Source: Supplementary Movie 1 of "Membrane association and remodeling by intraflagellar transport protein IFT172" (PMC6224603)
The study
The authors purify IFT172, the largest subunit of the intraflagellar transport machinery of cilia, from the Chlamydomonas sequence expressed in insect cells, and test in vitro how it behaves with lipid membranes, using liposomes, electron microscopy and giant unilamellar vesicles (GUVs). No cells are filmed here.

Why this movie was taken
It follows one GUV in real time while Venus-tagged IFT172 is supplied (probably 50 nM, as in the matching figure; the movie legend gives no concentration). The GUV is made of brain lipid extract (Folch fraction I) with 0.1% ATTO655-labelled DOPE and held in a microfluidic trap under slow flow. Confocal imaging, typically at the vesicle's equatorial plane. Left panel: IFT172-Venus, in a blue-green-yellow-white intensity scale. Right panel: membrane lipid dye, red; the meaning of the green pixels there at the start is not stated. One frame every 20 s; printed clock 00:00 to 15:00 min. Scale bar 5 µm.

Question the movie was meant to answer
What, if anything, happens to the IFT172 signal and to the vesicle over time after the protein is supplied?

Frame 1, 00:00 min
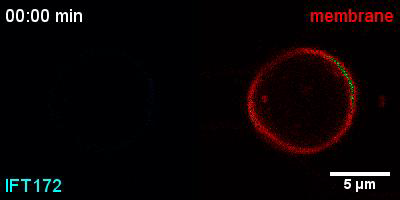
The system is a cell-free membrane: one giant vesicle of brain lipids, rich in negatively charged species such as phosphatidylserine, meeting a single purified ciliary protein. In cilia, IFT172 works within the IFT-B complex, in trains that motors carry along the axoneme just beneath the ciliary membrane. Its predicted architecture, β-propellers followed by a long helical-repeat region, resembles that of vesicle coat proteins. With motors, partner subunits and cytosol all absent, the experiment asks whether IFT172 alone can bind lipid, and whether binding then changes the membrane's shape or integrity.

At time zero the bilayer is closed and nearly spherical, about 9 µm across, with a continuous, smooth rim of lipid dye and only a slight flattening on one side. The small dye spots inside and beside it are probably lipid debris or smaller vesicles left from preparation. IFT172-Venus is almost undetectable: a barely visible trace follows parts of the rim, perhaps the first molecules arriving, perhaps background or dye bleed-through. The differently coded pixels on one arc of the membrane have no stated meaning, so I would not read them as a protein patch. This is effectively a bare membrane, the baseline for any later recruitment or deformation.

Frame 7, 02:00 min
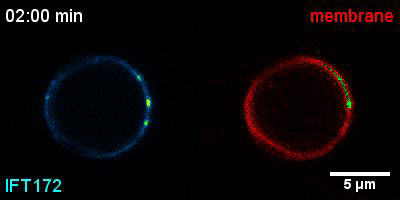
IFT172 is binding the bilayer on its own, with no partner subunit or motor. A faint, nearly complete IFT172-Venus ring is present by 00:20 and brightens gradually to 02:00, while the surrounding solution and the lumen stay dark. The protein is therefore strongly concentrated at the membrane, probably at first through charge attraction to the anionic lipids. The time-zero trace could still be early arrival or background.

The coat is uneven almost from the start: single weak puncta show at 00:40 and 01:20 at different sites and do not stay, then several brighter ones sit on the ring from 01:40. One of these persists to 02:00 and coincides with a spot in the lipid panel, whose coding remains unexplained. These may be IFT172 clusters assembling on the membrane, or protein-coated lipid particles docking: at 01:00 a free particle carrying both signals drifts past.

The vesicle remains whole. Gaps in the lipid rim between 00:20 and 01:00 close again, so they are probably vesicle movement during scanning, and the outline only wavers, with no lasting deformation yet.

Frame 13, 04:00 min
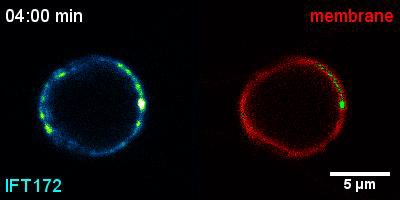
IFT172 keeps accumulating on the bilayer, and its distribution is turning from a mostly even ring into a coat studded with dense clusters. The protein between clusters roughly doubles in displayed brightness since 02:00, while puncta become brighter and more numerous: at first they lie mainly along one side, then from 03:20 they also appear on the opposite side. One cluster stays near the same membrane site and intensifies, with a weaker neighbour about 1.7 µm away, whereas others shift or vanish between frames, probably by drifting in the fluid membrane or leaving the focal plane.

Away from the persistent cluster, the lipid signal tends to be slightly higher where IFT172 clusters, but only a minority of clusters match a clear lipid spot. Self-association on the surface therefore fits most of them, though some may hold folded or docked membrane, and docking of preformed protein aggregates remains possible. The persistent cluster still overlaps the unexplained lipid-panel spot and could be a docked particle.

The rim is continuous and the outline slightly more angular, with one flattened flank, but no buds or tubules are visible. The section is now a little smaller, by nearly a tenth in area since 00:00, so volume loss or a slow change of section may have begun. Since lumen and surrounding solution are both dark, the Venus signal cannot show whether the membrane leaks.

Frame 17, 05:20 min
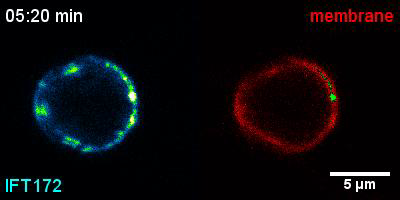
IFT172 is now gathering mainly in clusters: these stud more of the vesicle's circumference, while the dimmer ring between them brightens only a little. This fits protein self-associating on the bilayer, perhaps drawing in molecules already bound, although continued arrival from solution could also feed the clusters.

The clusters differ in mobility. One bright cluster keeps its membrane site throughout, with a second now growing steadily about 1.9 µm away in every frame, whereas on the far flanks bright clusters appear and disappear within 20 s, as at 04:20 and 04:40. Those are probably moving through the focal plane, by drift or by partial vesicle rotation, rather than assembling and dissolving. The stable pair travels along as the vesicle drifts by over half a micrometre, so it is held in the coat rather than pinned to a fixed point of the trap.

At 04:40 a few of the unexplained lipid-panel pixels appear beside a transient bright cluster, so that coding can accompany dense IFT172, but the arc carrying it at 00:00 had almost none, so it is no simple readout of the protein.

The membrane stays continuous, with two persistent flattened flanks that taper the vesicle. Its section has shrunk further, to about 85% of the starting area. Water loss, flow, the trap or a changing section could contribute as well as the coat, and no buds are visible.

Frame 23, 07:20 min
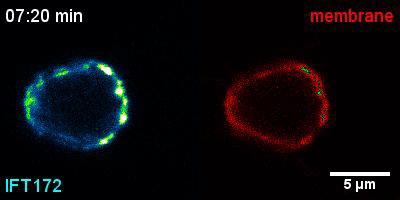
IFT172 keeps concentrating in dense clusters, now mostly on one side of the vesicle. The protein between clusters there also brightens, until by 06:40–07:00 this side carries a nearly continuous dense band, while the coat elsewhere stays dim with clusters that come and go. Self-association could make existing clusters into traps for mobile IFT172, and small clusters may also merge. The one-sidedness could equally reflect flow direction or trap contact.

The persistent cluster and its neighbour hold their order within the band, and their spacing widens slightly, from about 1.9 to 2.1 µm by 07:00. At 07:20 the whole vesicle has shifted by almost 1 µm and the pair has moved with it, now about 2.3 µm apart, with a third cluster visible between them.

With that shift, the membrane becomes visibly more angular and flatter-sided, and a dim break appears in the lipid rim just beyond the neighbouring cluster, where the protein is also sparse. A stiffening coat could resist rounding and bend sharply at its edge, but flow, rotation or a different optical section could also explain one frame. The section is now about a fifth smaller than at 00:00. No bud is resolved, and one section cannot tell whether the break is a fold or an opening.

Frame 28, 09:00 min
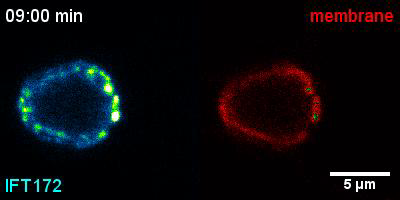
IFT172 is now held in a stable patch on one side of the vesicle, while the clusters elsewhere stay mobile. Two very bright clusters keep their order and roughly 2.4 µm spacing in every frame, joined by a dense stretch with a third cluster in it, even as the vesicle drifts by about half a micrometre. Clusters around the rest of the membrane change between frames. Simple whole-vesicle rotation would probably have displaced the pair too, so drift of mobile clusters within the fluid bilayer now seems likelier. The pair neither merges nor separates much, suggesting a cross-linked, slowly moving assembly.

The flat-sided shape seen at 07:20 persists, and so does the dim break beyond one end of the patch, so neither was a one-frame effect. From 08:20 to 09:00 a second notch deepens beside the cluster at the other end, leaving the lipid segment between them offset outward. A dense, stiff scaffold may be kinking the bilayer there, though the trap could contribute. Whether either break is an open hole cannot be told from one section, and no bud is resolved.

The visible section keeps shrinking, to about three quarters of its starting area. The unexplained lipid-panel pixels still mark this patch but are becoming fewer as its IFT172 stays bright, so they do not measure protein density.

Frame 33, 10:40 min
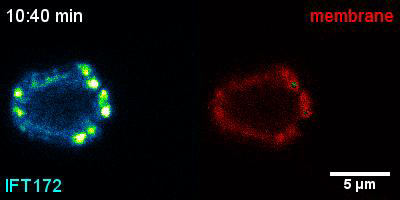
IFT172's stable patch holds while clusters elsewhere keep regrouping, and the membrane is buckling more between dense regions. The bright pair is still about 2.5 µm apart despite further vesicle drift, as expected of a cross-linked assembly. On neighbouring membrane, scattered clusters seen from 09:40 give way by 10:40 to two compact, bright ones. The opposite side also carries a few bright clusters, though these change between frames. Merging or capture of mobile protein could explain the compact clusters, but so could clusters entering the optical section, and a single frame does not establish coarsening.

The outward-offset segment between the notches recurs in every frame, making a scanning artefact less likely. By 10:20–10:40 the adjoining shoulder projects more sharply and one flank dips inward, probably because dense protein resists smooth curvature. The lipid rim is also broader and blurrier at 10:40, suggesting tilt, movement, altered focus or membrane folded within the section.

Dim rim gaps flank the patch in every frame, yet the vesicle does not burst or empty abruptly. Its section instead declines steadily, to about two thirds of the starting area, while the total lipid signal in the section falls much less. That fits slow loss of enclosed volume with the membrane kept and folded better than large-scale lipid loss, although an off-equator section could contribute.

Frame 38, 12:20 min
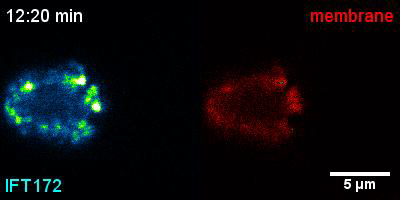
IFT172's stable patch still behaves as one cross-linked unit, while the membrane around it folds further. Its two brightest clusters remain about 2.5 µm apart although the vesicle drifts by roughly 0.7 µm. The segment between the notches stays offset throughout. By 12:00–12:20 its protein changes from a nearly straight stretch to a bent, thicker one, and the lipid segment becomes a compact lobe with dim gaps on both sides. The adjoining shoulder curls outward past its bright cluster. A stiff scaffold probably concentrates bending at its edges; this could be early bulging or fragmentation, but neither a closed bud nor an open hole is resolved.

Outside the patch nothing comparable lasts: the compact clusters on neighbouring membrane disperse by 11:00 and those opposite by 11:20, leaving several smaller, mobile ones. Lasting order therefore seems confined to the patch.

The vesicle's flanks broaden around a narrower, hazier lumen at 12:00–12:20, suggesting crumpling or a tilted, off-equator section. The section has shrunk by another tenth since 10:40, to about 60% of its starting area, so deflation is gradual if the section is still equatorial; no sudden collapse is seen.

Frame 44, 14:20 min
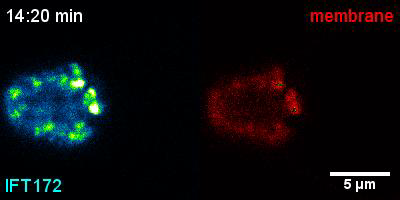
IFT172's dense patch is now a lasting assembly, and the membrane it covers looks like a distinct lobe set off from the vesicle. The bright pair still sits about 2.5 µm apart, and the third cluster, at the lobe's end nearest the shoulder and about 1.4 µm from the lobe's brightest one, has recovered after dimming at 12:20. It was already part of the patch by 09:00, so the arrangement is being maintained rather than newly gathered. The adjoining outward-curled shoulder also persists and carries a brighter cluster by 14:20, whereas clusters elsewhere keep appearing and fading.

The dim lipid gaps flanking the lobe remain even when the rest of the rim is crisp, as at 13:00, so general blur does not explain them. A stiff coat may have sharply folded or partly detached this segment, but membrane connections could lie outside the optical section.

The lumen clears partly at 13:00 and hazes again by 14:20, so tilt or focus contributes. Even at its clearest it is hazier than it was at 09:00, in both the lipid and the protein signal, so membrane folding into the section remains plausible. The section's area is similar to that at 12:20, so the earlier shrinkage has slowed.

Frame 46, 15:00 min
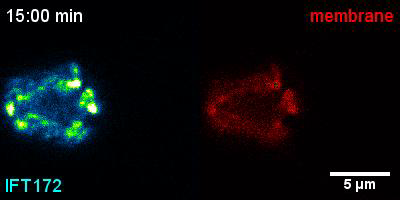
IFT172 ends the movie as a dense assembly on a strongly deformed membrane, while protein away from the patch still rearranges within 20 s. The bright pair stays about 2.5 µm apart, and the lobe's third cluster dims a little by 15:00 as signal spreads inward, so the patch still rearranges internally. The total IFT172 signal has nearly levelled off, perhaps because binding is approaching saturation, though its brightest clusters are at the top of the display scale. At the opposite end, two moderate clusters give way at 14:40 to a ring-like group and at 15:00 to one very bright cluster with smaller ones nearby. Merging or clusters entering the optical section could both explain this.

The membrane narrows toward that new cluster into a wedge, with denser lipid signal at its tip. IFT172 may be folding the bilayer there too, though faint haze outside the wedge suggests a tilted section. The lobe and its flanking gaps persist, but full detachment is not shown.

Overall, purified IFT172 binds this bilayer, clusters and accompanies lasting distortion, while the vesicle's visible section shrinks by about 40%. Without a protein-free control in this movie, flow, trap or osmotic effects cannot be excluded.

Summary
Purified IFT172 meets a brain-lipid bilayer without motors, IFT partners or ATP-driven machinery, so attraction to anionic lipids and self-association are the likely drivers. At 00:00 the vesicle is smooth and nearly bare. IFT172 forms a faint, nearly complete ring from 00:20, with fleeting puncta from 00:40 and brighter clusters from 01:40. By 04:00 clusters stud both sides and outshine the diffuse coat, which also brightens. One cluster persists from 01:40 and has a steady neighbour by 05:20, about 1.9 µm away. The pair widens to 2.3 µm at 07:20 and 2.4–2.5 µm from 09:00 to the end, with a third cluster between them, while others appear, fade or move. The membrane flattens gradually, becomes clearly flat-sided at 07:20 with a dim break beyond one end of the patch, gains a second notch by 09:00, and by 12:20 a compact lobe is flanked by dim lipid gaps. At 15:00 the lobe persists and the opposite end is wedge-shaped. Throughout, the visible section shrinks, from about 10 × 9 to 8 × 7 µm at its outer edge, losing about 40% of its area, mostly before 12:20. The lipid signal in the section falls only about a tenth, so volume loss with membrane folding fits better than lipid loss, though an off-equator section could contribute.

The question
The movie answers partly. It clearly shows IFT172 accumulating on the membrane (00:00 to 04:00), then concentrating in clusters, some long-lived (04:00, 09:00, 15:00), with total signal levelling off after about 13:40. It also clearly shows the vesicle shrinking in section and changing from round to lastingly distorted (09:00, 12:20, 15:00), with the sharpest changes beside the densest protein. It does not prove that IFT172 causes the distortion, because no protein-free vesicle is shown under the same flow and illumination. In another microfluidic trap, most vesicles stayed spherical at low flow, while osmotic deflation made deformation easier [PMC7756778], so osmotic control matters here. Nor does the movie resolve budding, detachment or rupture: the gaps from 07:20 on come from one optical section, and no soluble marker reports leakage.

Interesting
1. The stable pair spans a lipid gap, one cluster on the shoulder and one on the lobe, yet its spacing barely changes after 09:00 while the vesicle shrinks around it. A protein bridge or out-of-plane membrane may link them. The spacing is well supported; the link is a guess. Test with z-stacks and by photobleaching the patch versus the diffuse coat.

2. The patch forms on the side carrying the unexplained lipid-panel pixels at 00:00, before appreciable binding. These pixels dwindle to specks by 12:00 while IFT172 there stays bright, so they do not report protein density; they may flag the strongest lipid-dye pixels. A pre-existing membrane feature could seed clustering, or the overlap may be chance. Low confidence. Test by imaging bare vesicles, clarifying that coding, and varying lipid composition.

3. The vesicle's centre drifts about 4 µm, and its final wedge points in the drift direction, opposite the patch. Flow may press it into the trap, perhaps because coating or deflation changed its mechanics. The drift is clear, its cause uncertain. Test by stopping or reversing flow, with Venus-only controls, matched osmolarity and micropipette aspiration.

